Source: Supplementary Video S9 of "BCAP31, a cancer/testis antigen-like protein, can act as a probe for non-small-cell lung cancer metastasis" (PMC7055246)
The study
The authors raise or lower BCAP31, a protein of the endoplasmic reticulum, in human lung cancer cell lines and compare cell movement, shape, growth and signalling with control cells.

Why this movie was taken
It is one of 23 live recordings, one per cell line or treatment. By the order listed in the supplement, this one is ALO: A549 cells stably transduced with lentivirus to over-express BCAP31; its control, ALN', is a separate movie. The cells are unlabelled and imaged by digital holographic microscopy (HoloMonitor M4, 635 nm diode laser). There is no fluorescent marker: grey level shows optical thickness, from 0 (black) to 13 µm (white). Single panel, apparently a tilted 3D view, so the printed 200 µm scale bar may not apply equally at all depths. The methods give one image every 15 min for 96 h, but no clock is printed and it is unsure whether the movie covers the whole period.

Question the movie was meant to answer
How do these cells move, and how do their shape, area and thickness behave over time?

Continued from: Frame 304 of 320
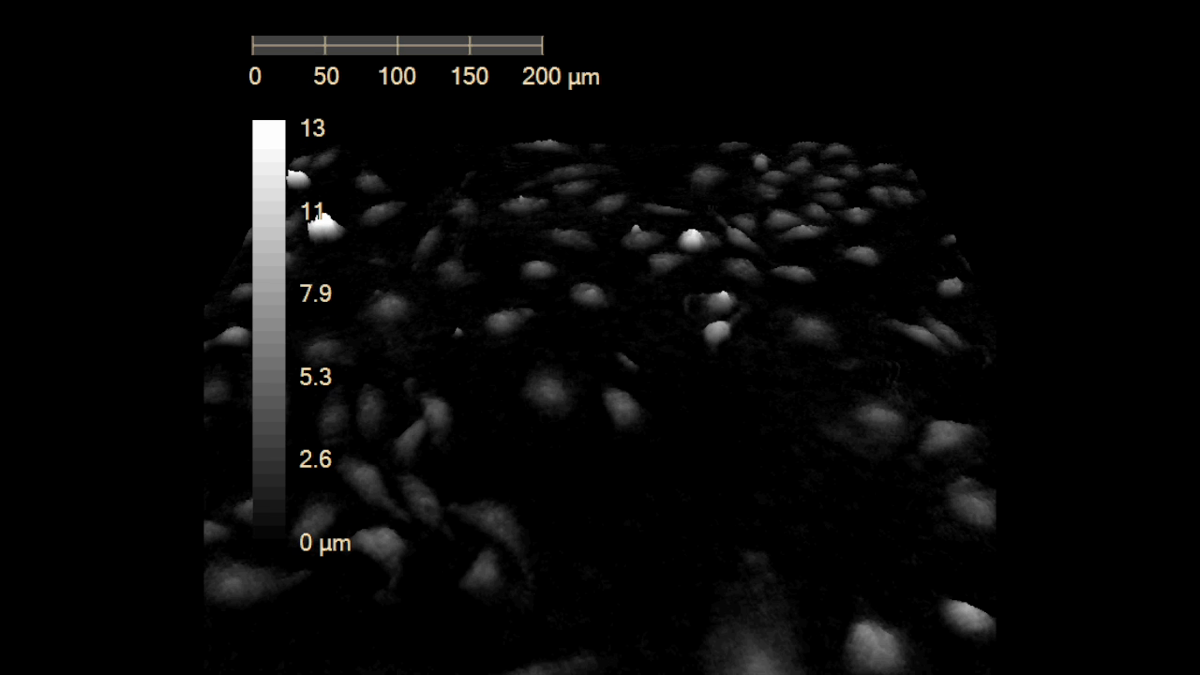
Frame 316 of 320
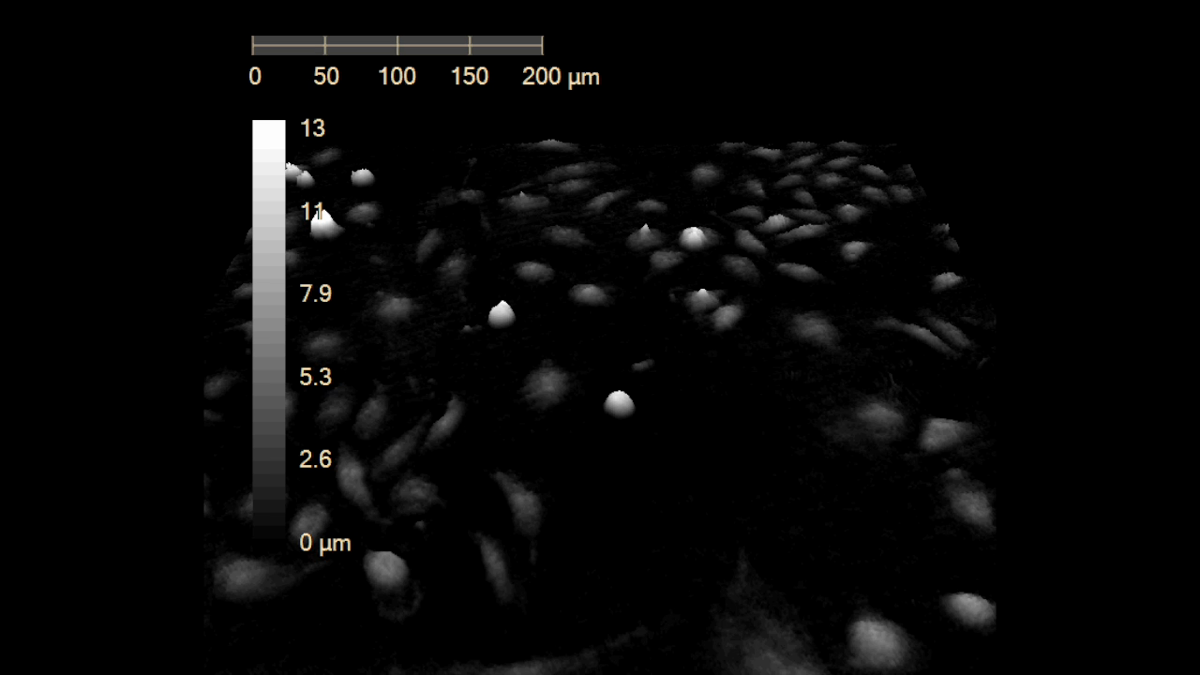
Division enters a new round while the crawling cells keep reshaping. The low oval cell beside the open substrate abruptly becomes a tall, smooth sphere and stays round. Another, farther back, first shortens into a thick bar and is a tall sphere by the end. Both are probably entering mitosis. The second lies close to a small fragment that was there before it rounded; only a short, faint strand between them, left as the bar's tapered end pulled in, is likely to be its own retraction residue. Deep on the left, one tall cell gives way to two adjoining bodies, consistent with cleavage, and a low neighbour rounds up. The tallest cell there remains uncleaved, after about an hour at 15 min per image.

The cell behind the upright one moves into the space its curved rim enclosed and lowers somewhat, so its late thickening was contraction, not early rounding. The upright cell also flattens. In the near-left group, the recent sisters lengthen into parallel spindles while a neighbouring spindle shortens into an oval. The front mound rounds up further but extends a thin, curved rim, suggesting a new lamella. The persistently tall cell still shows no cleavage.

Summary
The A549 cells alternate between attached crawling and division. Crawling cells push out thin margins, probably actin-rich lamellae, move their bodies in and pull tails free. Dividing cells round into tall spheres, cleave into touching daughters, then flatten unequally and often become spindles. The first cleavages come within the first interval (by frame 28), several follow around frame 70, and divisions recur to the end (cleavage at 130, 172, 190, 232, 256, 268, 280 and 292; new spheres at 316). The broad central cell crawls by stretching from a held rear and releasing it (46–220), loses polarity briefly (244), and nears the field edge with its tip fixed (292–304). Crowding rises, but a large open area remains, so expansion looks mostly local. The movie holds 54 distinct images, each shown for about six frames; at 15 min per image it covers about 13 h, not 80 or 96 h. A rise from roughly 80 to 115 cells fits this, as does the cleavage of most clearly seen spheres within one to three images. Nothing here by itself shows BCAP31's effect.

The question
Partly answered. Most cells move by short protrusion-and-retraction steps; the central cell is more persistent, and some cells barely move. Shape switches reversibly among ovals, spindles and crescents (220–232, 268–280). Spreading generally lowers cells and contraction thickens them. Mitotic cells are tallest with the smallest footprint: one sphere of about 11 µm optical thickness gave daughters near 9 µm, and one of these fell to about 3 µm within 45 min (244–268). Typical cells peak near 4 µm at the start, middle and end, so there is no clear population-wide trend in thickness, although spindles become commoner near-left (316). Perspective prevents reliable areas or speeds, and optical thickness also depends on cell density. The ALN' control movie shows the same crawling, rounding and division, with cell number rising by a similar factor (roughly 75 to 100). One field each cannot establish or exclude a modest effect. In other work, raising BAP31 did not change A549 growth, and lowering it reduced growth in A549 and migration in lung cancer cells (PMC8960194).

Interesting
First, one cell stays about 11–13 µm tall from frame 1 to 316, roughly 13 h, while it crawls, puts out limbs, reverses direction and never clearly cleaves; a small body separating near it at 172 may be a late daughter or an overlapping neighbour. The ALN' movie also has a tall cell that lasts throughout, so this need not depend on BCAP31. It may be weakly spread, multinucleate or unusually contractile. A nuclear reporter with a membrane label would decide. The low cell and two thicker neighbours on the right that stay in place are less telling: not dividing for 13 h is shorter than a usual cell cycle.

Second, the central cell stretches from a fixed tip before releasing it (at 130 and again at 220), suggesting rear adhesion limits its advance. The pattern is clear; the mechanism is a guess. Image paxillin with traction forces, and inhibit ROCK or calpain.

Third, curved rims enclose bare substrate before bodies fill it (220–232, 268–292, 304–316). This suggests lamellae that spread around a gap before cytoplasm follows. I am moderately sure, since a thin central membrane may be invisible. Test with membrane and LifeAct labels under TIRF, and with Arp2/3 inhibition. Replicate fields of ALO and ALN' would show whether any of these depends on BCAP31.

